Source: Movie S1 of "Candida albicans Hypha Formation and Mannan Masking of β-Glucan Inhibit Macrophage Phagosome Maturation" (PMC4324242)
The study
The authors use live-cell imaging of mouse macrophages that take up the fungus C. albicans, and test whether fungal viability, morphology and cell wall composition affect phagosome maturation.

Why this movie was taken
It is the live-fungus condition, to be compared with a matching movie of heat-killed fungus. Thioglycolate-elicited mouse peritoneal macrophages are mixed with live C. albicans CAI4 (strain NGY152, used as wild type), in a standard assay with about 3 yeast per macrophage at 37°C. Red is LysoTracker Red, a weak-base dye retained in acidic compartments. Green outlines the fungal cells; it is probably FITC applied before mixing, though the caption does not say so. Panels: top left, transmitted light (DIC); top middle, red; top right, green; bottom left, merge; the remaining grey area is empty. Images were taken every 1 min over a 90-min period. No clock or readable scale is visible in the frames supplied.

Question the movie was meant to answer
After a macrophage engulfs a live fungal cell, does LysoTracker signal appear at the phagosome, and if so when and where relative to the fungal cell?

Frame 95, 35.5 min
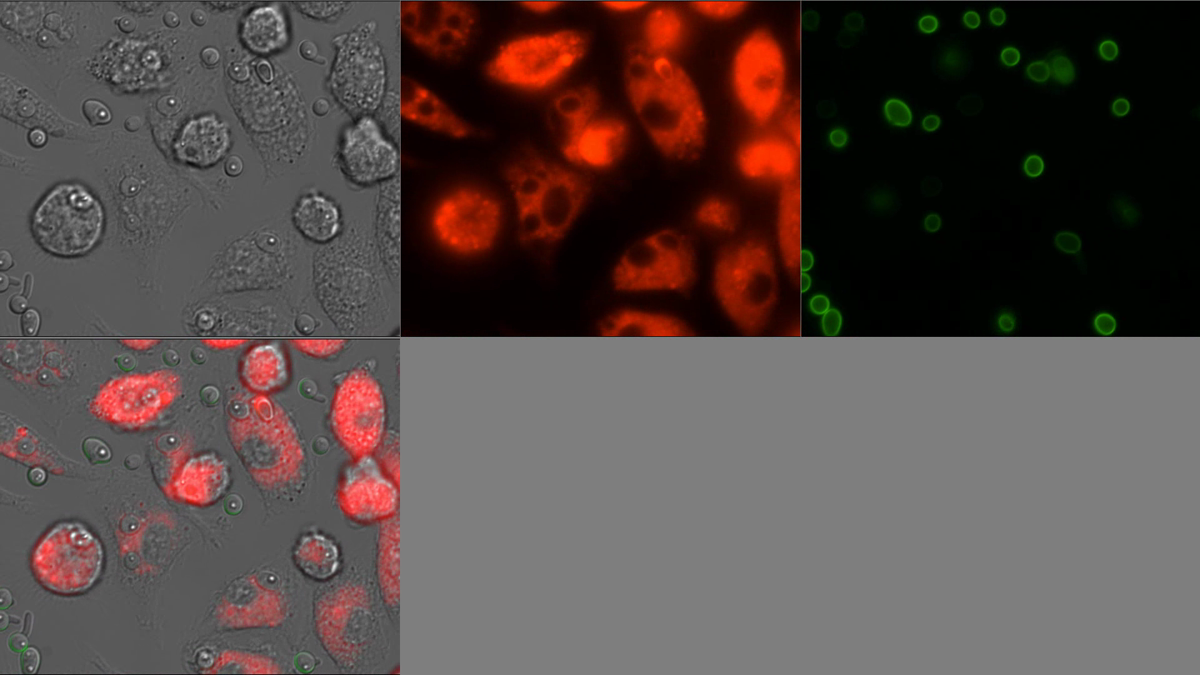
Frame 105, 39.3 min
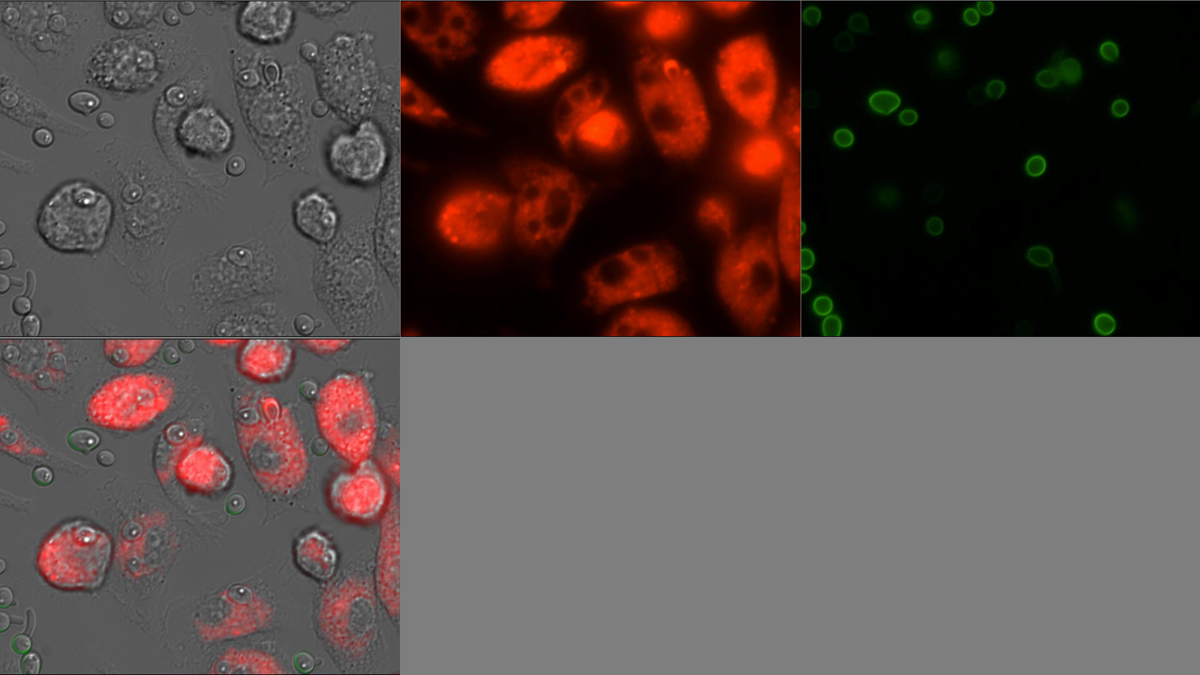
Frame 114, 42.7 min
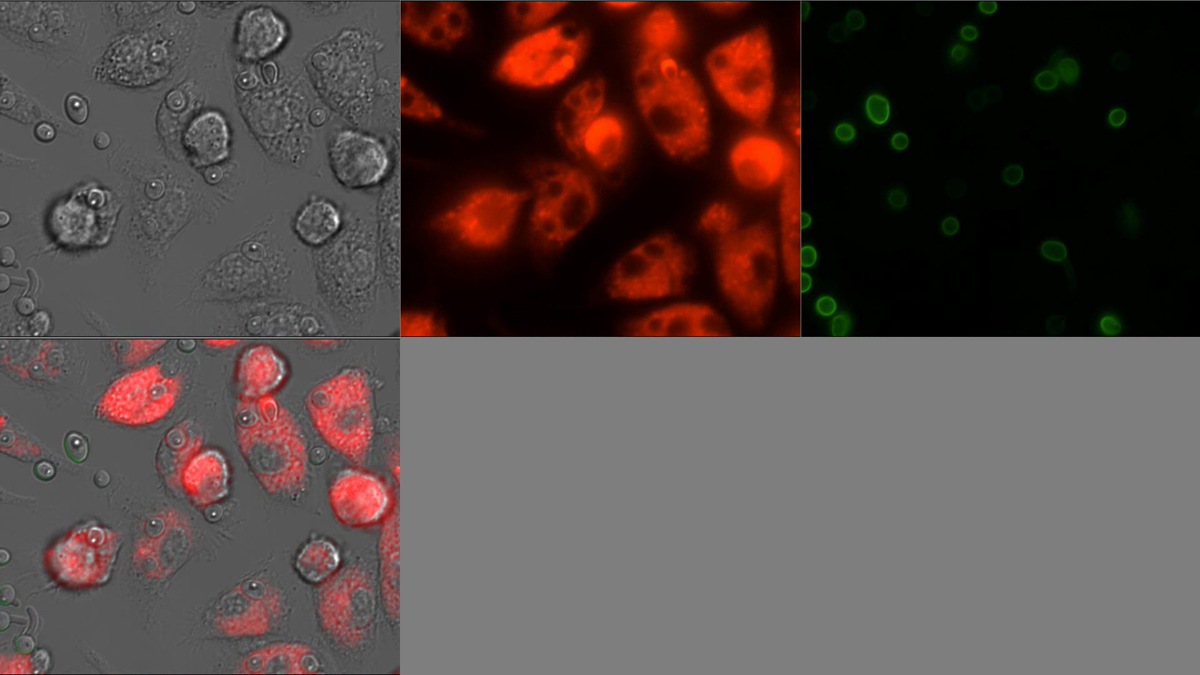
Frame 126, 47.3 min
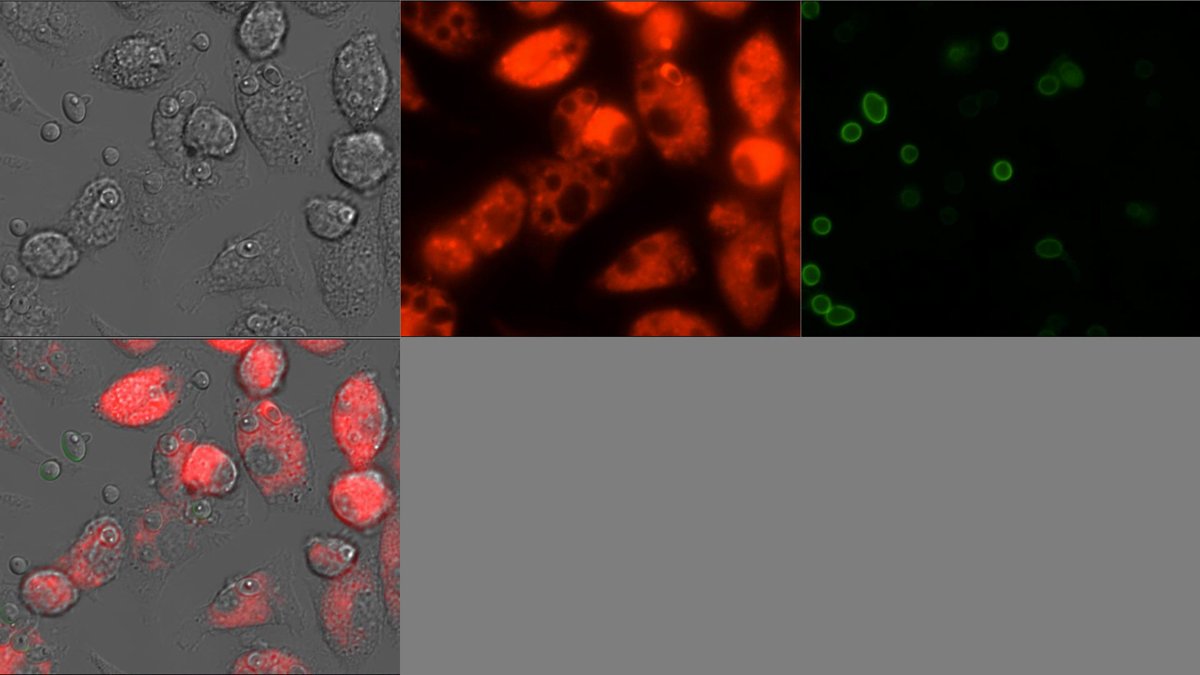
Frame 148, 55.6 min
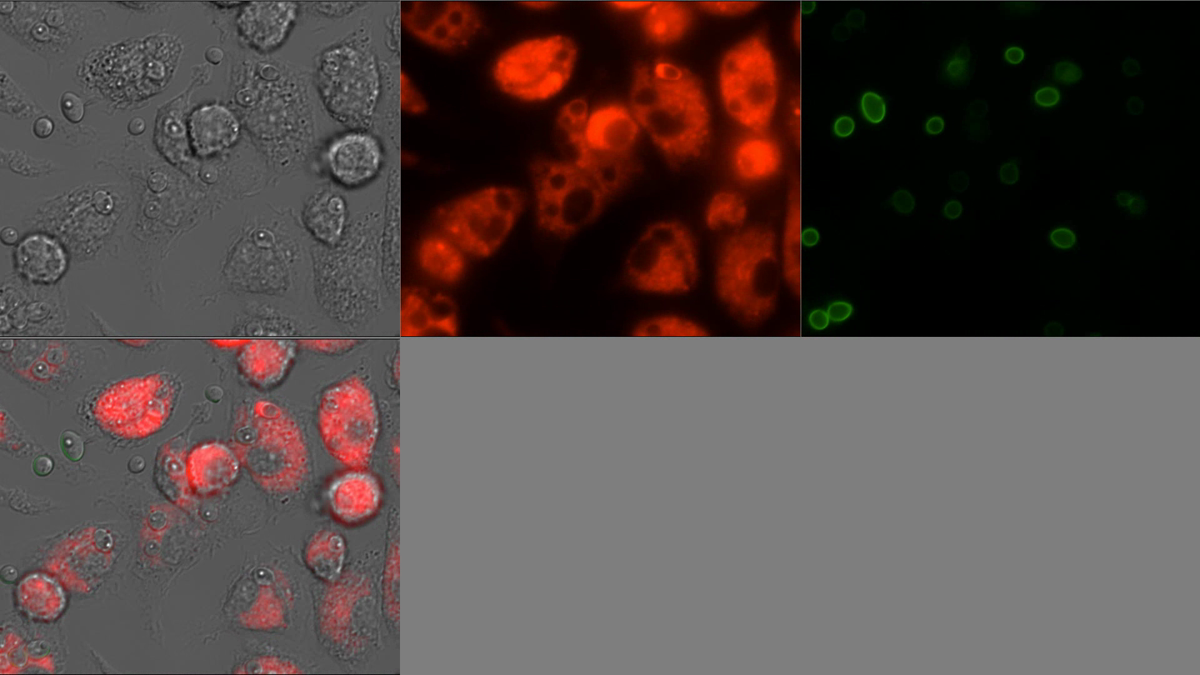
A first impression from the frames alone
A yeast dims against one macrophage, recovers, and is then taken up by another: possible release or hand-over. Frames: the wall is bright until 42.0 min and dims sharply by 42.7, when a faint LysoTracker loop from the rounded cell's side borders it. It is bright again by 44.6. The second-from-left macrophage then spreads to it, and a gap opens there by 46.5. The same yeast dims, brightens and dims between 49 and 52 min. Inference: the first cell may have briefly sealed and acidified a compartment, then lost it, leaving the yeast for its neighbour. Alternatively, a thin process of the second macrophage held it throughout, and this was an early pH flash. Either would be an unstable early phagosome, which the background does not predict.

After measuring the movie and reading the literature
Swallowed live yeast flicker between acid and neutral
The flagged yeast was most likely held by one macrophage, not passed between two; the pocket around it seems to turn acid, lose its acid and turn acid again, and about 10 of 17 swallowed yeasts that dimmed in this one movie did the same.

What could not be tested comes first. Nothing here labels the two macrophages' membranes, reports whether the phagosome is sealed, or gives absolute pH, and there is no second live movie of this type. Ownership is therefore inferred, and the cause of acid loss is open.

The flagged event is real. A live yeast against a rounded macrophage falls in mean ring brightness from 90 to 34 to 18, returns to 86, stays near 90 for about four minutes, falls to 42, returns to 85 and sinks to about 20. Its outline and transmitted-light highlight do not change. A LysoTracker loop is present in the two dim images and absent when the yeast is bright. FITC dims in acid and LysoTracker gathers in acid, so the simplest reading is acid gained, lost and regained.

Hand-over is the less likely reading. A lamella from the lower macrophage reaches the yeast before it dims, and the yeast slides towards that cell while the rounded cell stays put. Against this, in the first dim image the loop is not cleanly joined to the lower cell, and the rounded cell's glow hides one side. Reopening of the lower cell's cup remains possible for this first flash.

The behaviour is common in this movie. After checking all 35 automatic jumps by eye, about 30 hold, in about 10 of 17 yeasts that dimmed; 4 or 5 were doubtful or defocus, and two yeasts had been counted twice. LysoTracker around the yeast fell on average at re-brightening in 12 of 12 tracks, though 4 of 31 events went the other way; it rose at drops in 16 of 19 tracks, with 10 of 52 events contrary. Yeasts jumped at different times. In the heat-killed movie none of 11 engulfed yeasts flashed, but its green display is saturated.

The source figures showing this assay, 1, 2 and 9, give time to first LysoTracker, stills and percentages, not reversals, and the passages read say nothing of them. Flashes themselves are known: Westman and colleagues recorded them after three hours of hyphal growth and proposed tearing and repair. What is left is earlier timing and shape. Only three yeasts flashed within about 13 minutes of first dimming, one of them with a faint projection; others took 20 to 50 minutes. In about 8 of 10 no tube was visible in the plane. Their report that yeast-locked phagosomes stay acid on average speaks against a hypha-free cause. Fast ratiometric imaging of yeast-locked, wild-type and killed cells in the first half hour, with a membrane label, would decide.

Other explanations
1. Hand-over from the rounded macrophage. For: contact from at least f95; loop not joined to the lower cell at f114; red rises on the rounded cell's side. Against: lamella of the lower cell arrives before the first dimming, the yeast moves towards it, and yeasts deep inside single cells flash the same way. The two-membrane-label test cannot be run here. 10-15%.
2. Cup of the second cell closes and reopens. For: earliest flash, thin lamella. Against: flashes recur deep in cells. About 25% for this first flash; not excluded.
3. Focus, tilt, bleaching, exposure, repeated frames. Against: checks. It does explain 4-5 of 35 tracker jumps. Under 3% for the flagged yeast.
4. Fungal ammonia. For: live only. Against: abrupt jumps within one interval and re-acidification; slow rises between drops in some tracks (6, 25, 32) would fit it. About 10%.

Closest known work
PMC6134096 (Westman 2018; opened by passages) is the nearest: C. albicans phagosomes 'frequently underwent a series of rapid changes in pH' (pH flashes, up to 6 each) by dual-wavelength imaging after 3 h of hyphal growth, ascribed to membrane tearing and repair. Same: repeated reversible acid loss per phagosome. Different here: primary peritoneal macrophages, within 90 min, in some within 2-13 min of first dimming, often with no visible hypha. Its yeast-locked phagosomes stayed acid over 4 h on average, which speaks against a hypha-free cause; the passages read give no flash count for them.
PMC7713255 (opened): phagosomal calcium release and lysosome insertion during filament growth.
PMC3953444 (opened): FITC/LysoTracker ratio and ammonia, no flashes found.
PMC4363425 (opened) and PMC8635980 (opened): no flashes found in passages read.
PMC1976318, PMC9302974 (abstracts only): Cryptococcus transfer between macrophages.
Left as new: only the earlier timing and the yeast shape.

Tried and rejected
Focus or tilt; bleaching (reversible); exposure, repeated frames and synchrony; bleed-through (wrong sign). My first statement that first flashes came a median 6 min after first dimming is withdrawn: some tracks started late or were duplicates. Looking back, #55 was already dim and inside for over 9 min, and the 32/60 pair was inside for about 28 min before flashing; #6, #25, #50 flashed after about 30-50 min or more; #1 after 20. The first S2 tracker count was edge artefact; 6 jumps left, 5 inspected and rejected. Straight red profiles did not settle the rounded-cell side. S3/S4 tracks unusable.

